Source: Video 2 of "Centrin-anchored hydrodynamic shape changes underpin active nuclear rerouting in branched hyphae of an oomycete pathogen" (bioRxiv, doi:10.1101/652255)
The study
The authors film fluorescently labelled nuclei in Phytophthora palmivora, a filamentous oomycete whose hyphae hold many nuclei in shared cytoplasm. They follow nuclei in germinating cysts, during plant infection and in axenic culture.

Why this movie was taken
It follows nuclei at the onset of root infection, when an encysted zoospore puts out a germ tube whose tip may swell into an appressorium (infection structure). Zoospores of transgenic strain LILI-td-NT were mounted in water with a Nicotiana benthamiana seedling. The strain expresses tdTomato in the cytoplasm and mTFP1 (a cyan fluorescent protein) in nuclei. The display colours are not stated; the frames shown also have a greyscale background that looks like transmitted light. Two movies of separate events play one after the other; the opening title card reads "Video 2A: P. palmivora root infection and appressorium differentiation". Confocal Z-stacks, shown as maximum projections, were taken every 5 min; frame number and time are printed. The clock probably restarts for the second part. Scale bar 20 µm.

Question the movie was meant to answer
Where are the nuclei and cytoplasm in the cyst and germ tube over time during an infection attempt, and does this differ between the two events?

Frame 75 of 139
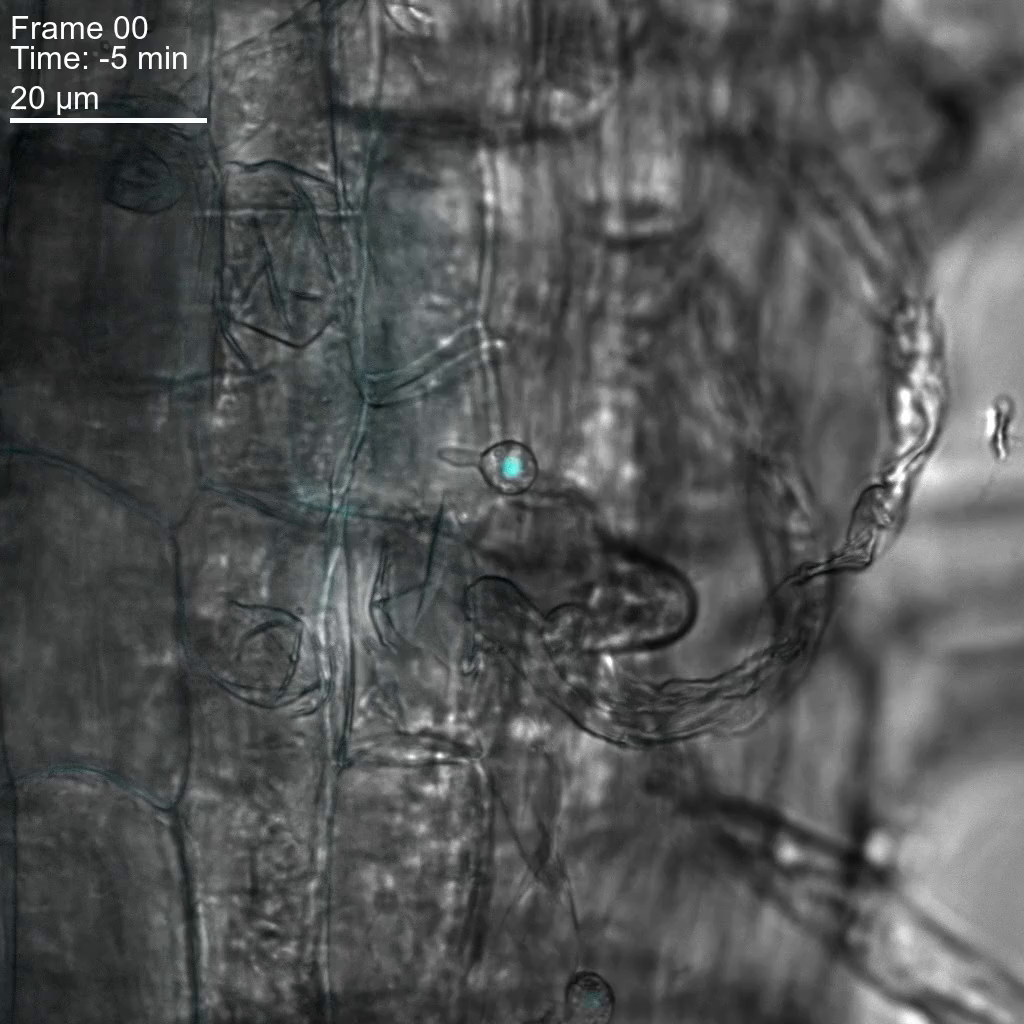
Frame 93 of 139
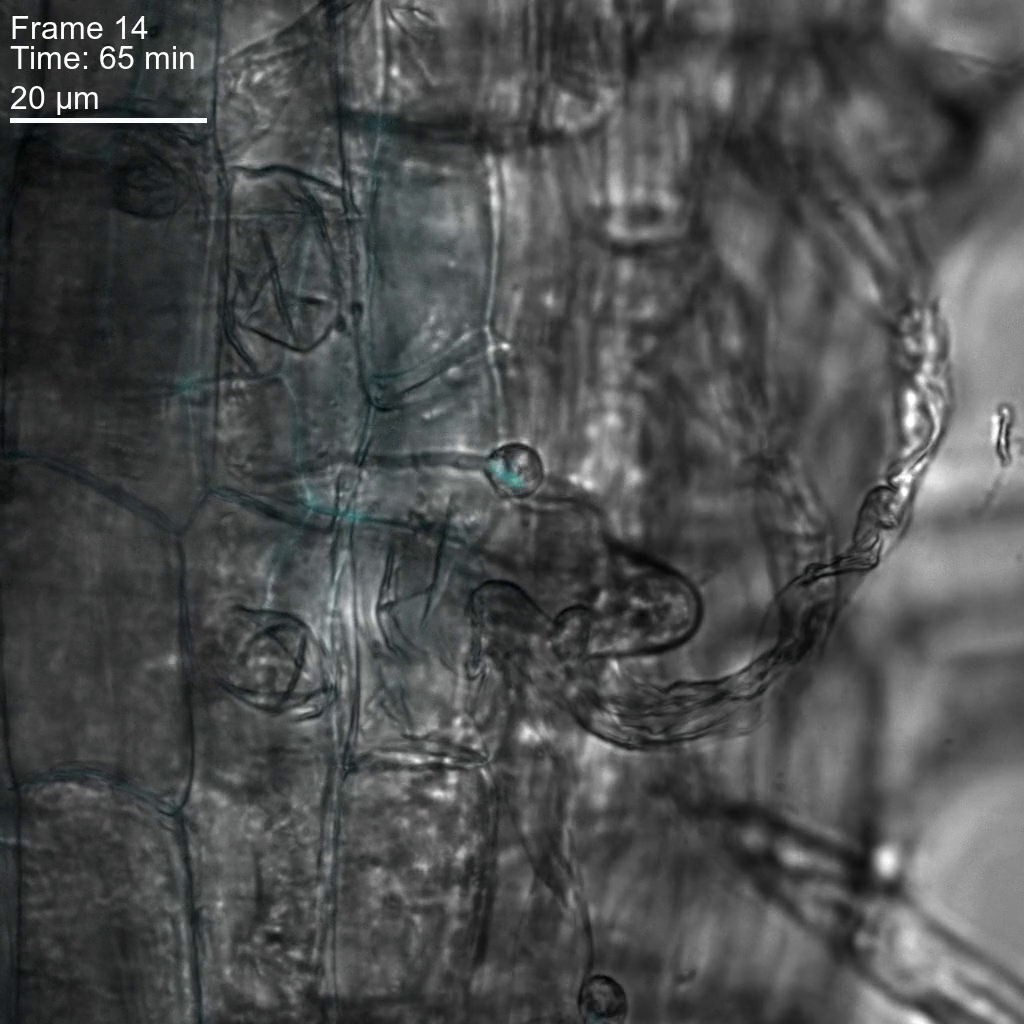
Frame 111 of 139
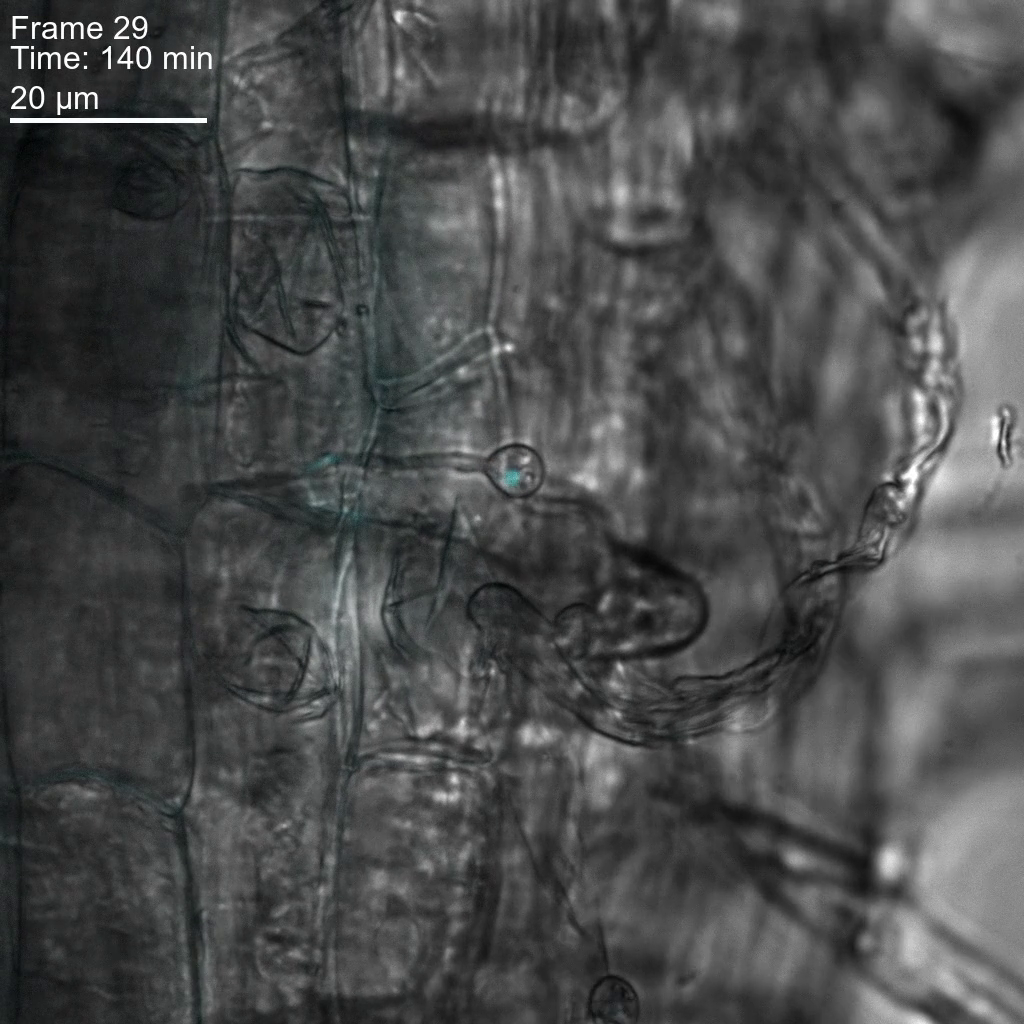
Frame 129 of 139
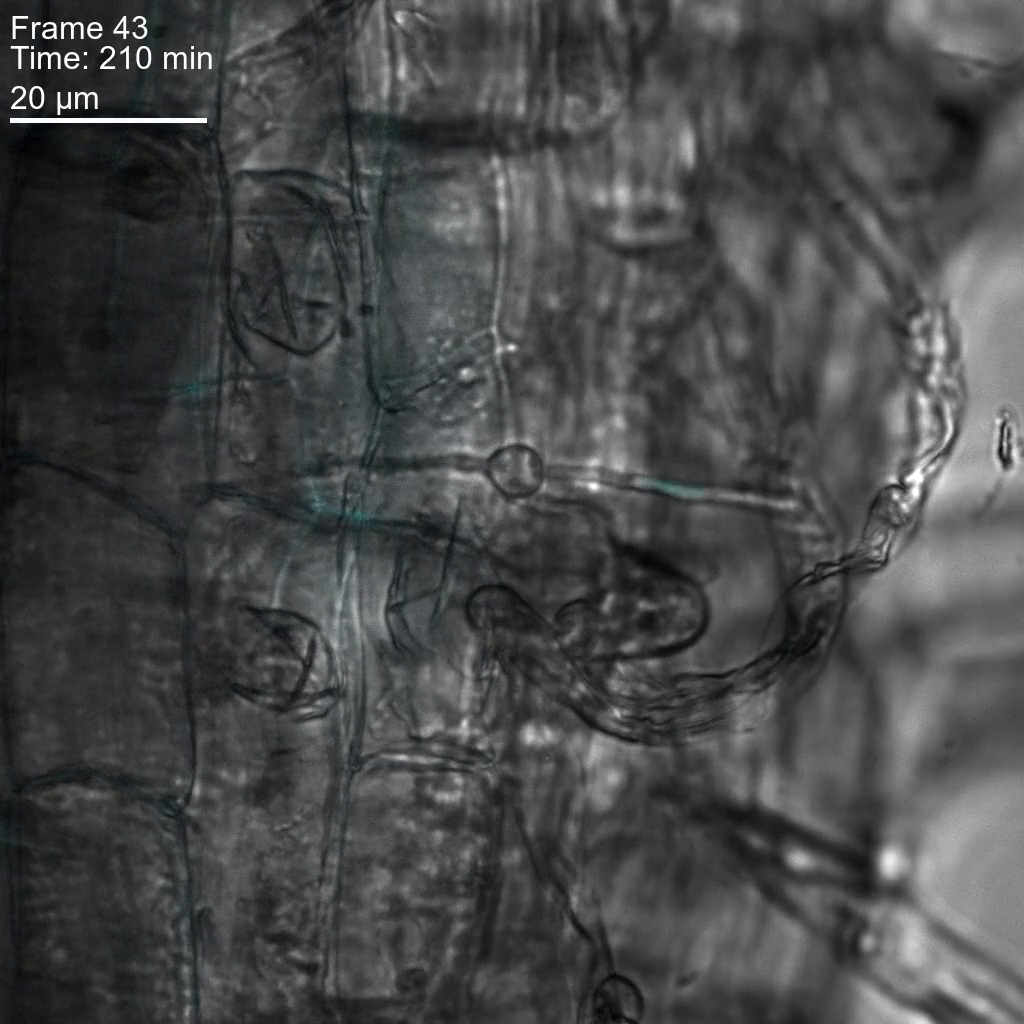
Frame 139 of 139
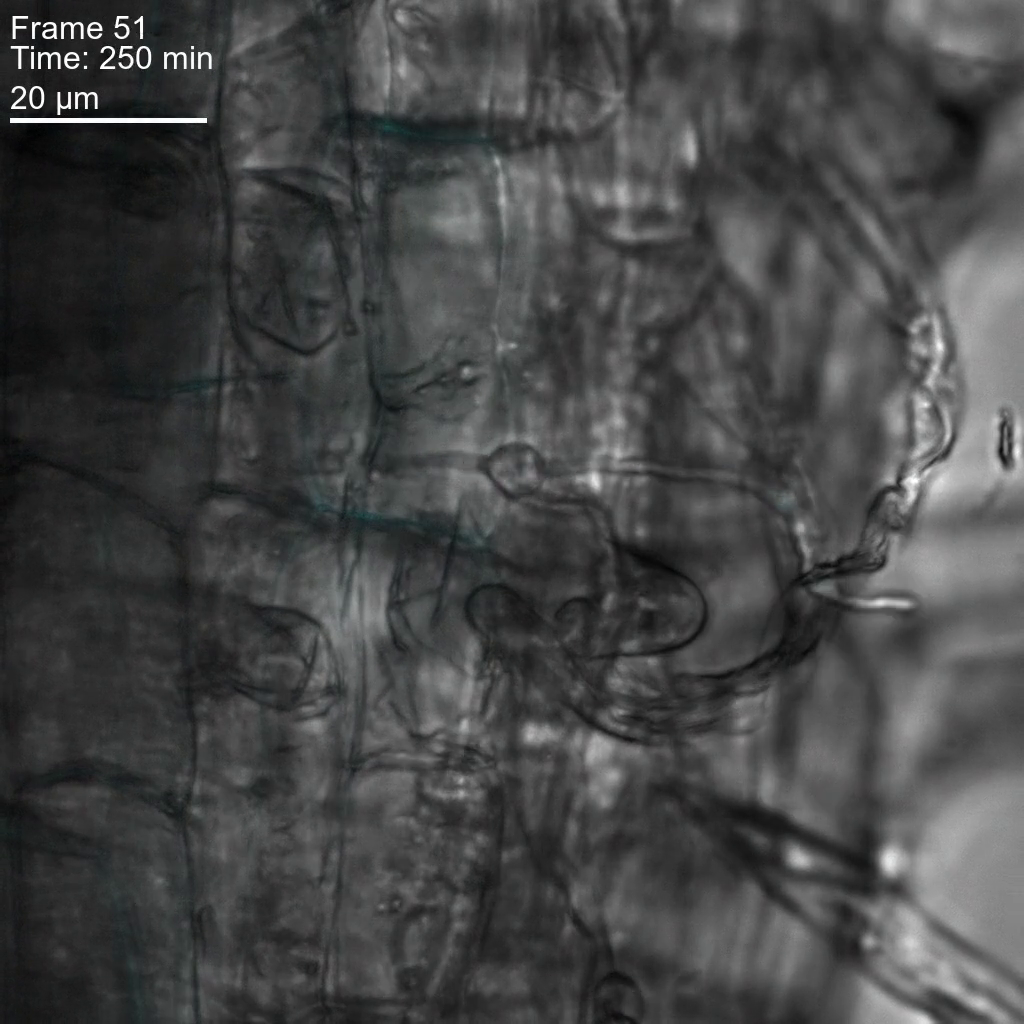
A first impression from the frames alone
A nucleus reappears in the apparently emptied cyst, possibly withdrawn backwards from the abandoned first tube. Seen: the first-tube nucleus fades from about 160-180 min, the cyst has no visible nucleus at 200-220 min, and faint mTFP1 is in the cyst at 235 min, while the notes place the leading nucleus in the second tube. Inference: the first nucleus travelled back through the narrow tube, so nuclei can be recalled from a failed front. The return itself is not seen. Two rivals remain: a third nucleus formed by another division around the 190 min thread, with one product out of focus, or a nucleus that became visible only with the focus change near 225 min.

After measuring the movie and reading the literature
Nucleus apparently withdraws from a failed infection tube
In the one failed infection attempt filmed (1 of 1), a nucleus left the spore for a new tube and the nucleus from the abandoned tube apparently moved back into the spore; the authors already report this and show it in their Figure 2B, although the movie itself does not show the return journey.

First, what could not be tested. The raw z-stacks and a lineage marker would settle which nucleus refills the cyst; neither is available. The test that could be run, finding the backward passage in the movie, came out against: no nucleus is seen crossing the first tube at 195-220 min, although the same profile detects the outward passages in both tubes. There is one such event, 1 of 1.

A Phytophthora palmivora cyst on a root first sends a germ tube to the left. One nucleus (N1) stays in the cyst; another (N2) settles 19-20 µm down the tube. No swollen infection structure forms, and near 155-160 min a second tube appears opposite.

The observation is real. N2's signal fades in place, from 8,069 at 120 min to 34 at 195 min. N1 is drawn into the second tube at 190-200 min. The cyst is then empty at six successive time points and faintly refilled at five, 225-245 min, while the leading nucleus is still visible in the second tube. The refill is 5-14 times the largest of 150 null discs at the same times; at 250 min it is back within the null. It starts at a focus or stage jump, so its timing cannot be trusted.

The source figure supplies the missing step. Figure 2B shows N2 in the distal tube at 3h05 and 3h15, an elongated nucleus in the first tube beside an empty cyst at 3h25, and one in the cyst at 4h00. The text says N2 retreated into the cyst and that nuclei may be recalled and rerouted. The mBio version says the same. This is the first reader's inference almost word for word.

Return of N2 is therefore the best explanation, about 80%, resting mainly on one panel. Three measurements count against it: no visible passage, refill at the focus jump, and over half the visible signal missing at 190-195 min, so a hidden daughter of a division is not excluded. Movie 1 has one cyst where a product of an apparent division returns. Why the movie loses N2 while the figure keeps it is unresolved; focus drift was not demonstrated.

Seen: emptying, refilling, and the figure's positions. Inferred: one nucleus throughout. Untested: that failure of the tube triggers the return, by what mechanism, and whether other cysts do it.

Verdict: observation confirmed, interpretation partly supported, and already in the source paper. Movie users should know that the file does not contain the returning nucleus that the figure displays.

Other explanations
(a) The nucleus in the cyst is a new daughter from a division near 190 min: about 12%. For: stretched signal joining cyst and second tube at 190 min; more than half the visible signal is missing at 190-195 min; in Movie 1 a product of what looks like a division returns to a cyst. Against: cyst at baseline for six time points; the 3h25 panel shows two nuclei only, one of them in the first tube.
(b) A nucleus in the cyst all along, revealed by the focus change: about 6%. For: the refill starts at exactly the 220-225 min jump. Against: the 3h25 panel shows an empty cyst, and the movie showed the cyst nucleus well until 190 min. The jump may still set when the returned nucleus first becomes visible.
(c) Noise, bleed-through or compression: about 2%. Against: five successive time points 5-14 times the largest of 150 null discs, with a matching figure panel. The null sites avoid the autofluorescent left half.

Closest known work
PMC6775453 (opened in passages): the mBio 2019 version of the same study, with the same Figure 2B caption and the same statement that N2 retreated and that nuclei may be recalled. It differs here only in wording ('in rare instances' against 'a rare event'); I did not view its figure images. Nothing biological is left as new. Not opened, openings seen only: PMC2276476, cell cycle and appressoria in Colletotrichum, and PMC5306229, actin in P. infestans germ tubes; neither opening mentions nuclear return. Five searches gave no other report in the titles and openings seen.

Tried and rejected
Profile along both tubes to find the backward passage: none at 195-220 min, though it found both outward passages. Background-subtracted box on the proximal first tube: no excess above 45 at 175-195 min against 6,609-8,696 for the outward passage; for 200-220 min this test is circular because those frames are the baseline, so it is not counted there. Centre of the fading distal signal: steady at 110-175 min; the shift to x=339 at 180 min rests on only 199 counts and is not used. Signal totals as proof of no division: withdrawn, totals dip by over half at 190-195 min. Lateral drift: about 2 px after 155 min, too small. Movie 1 as a repeat: rejected, it appears to be division and return of a product.

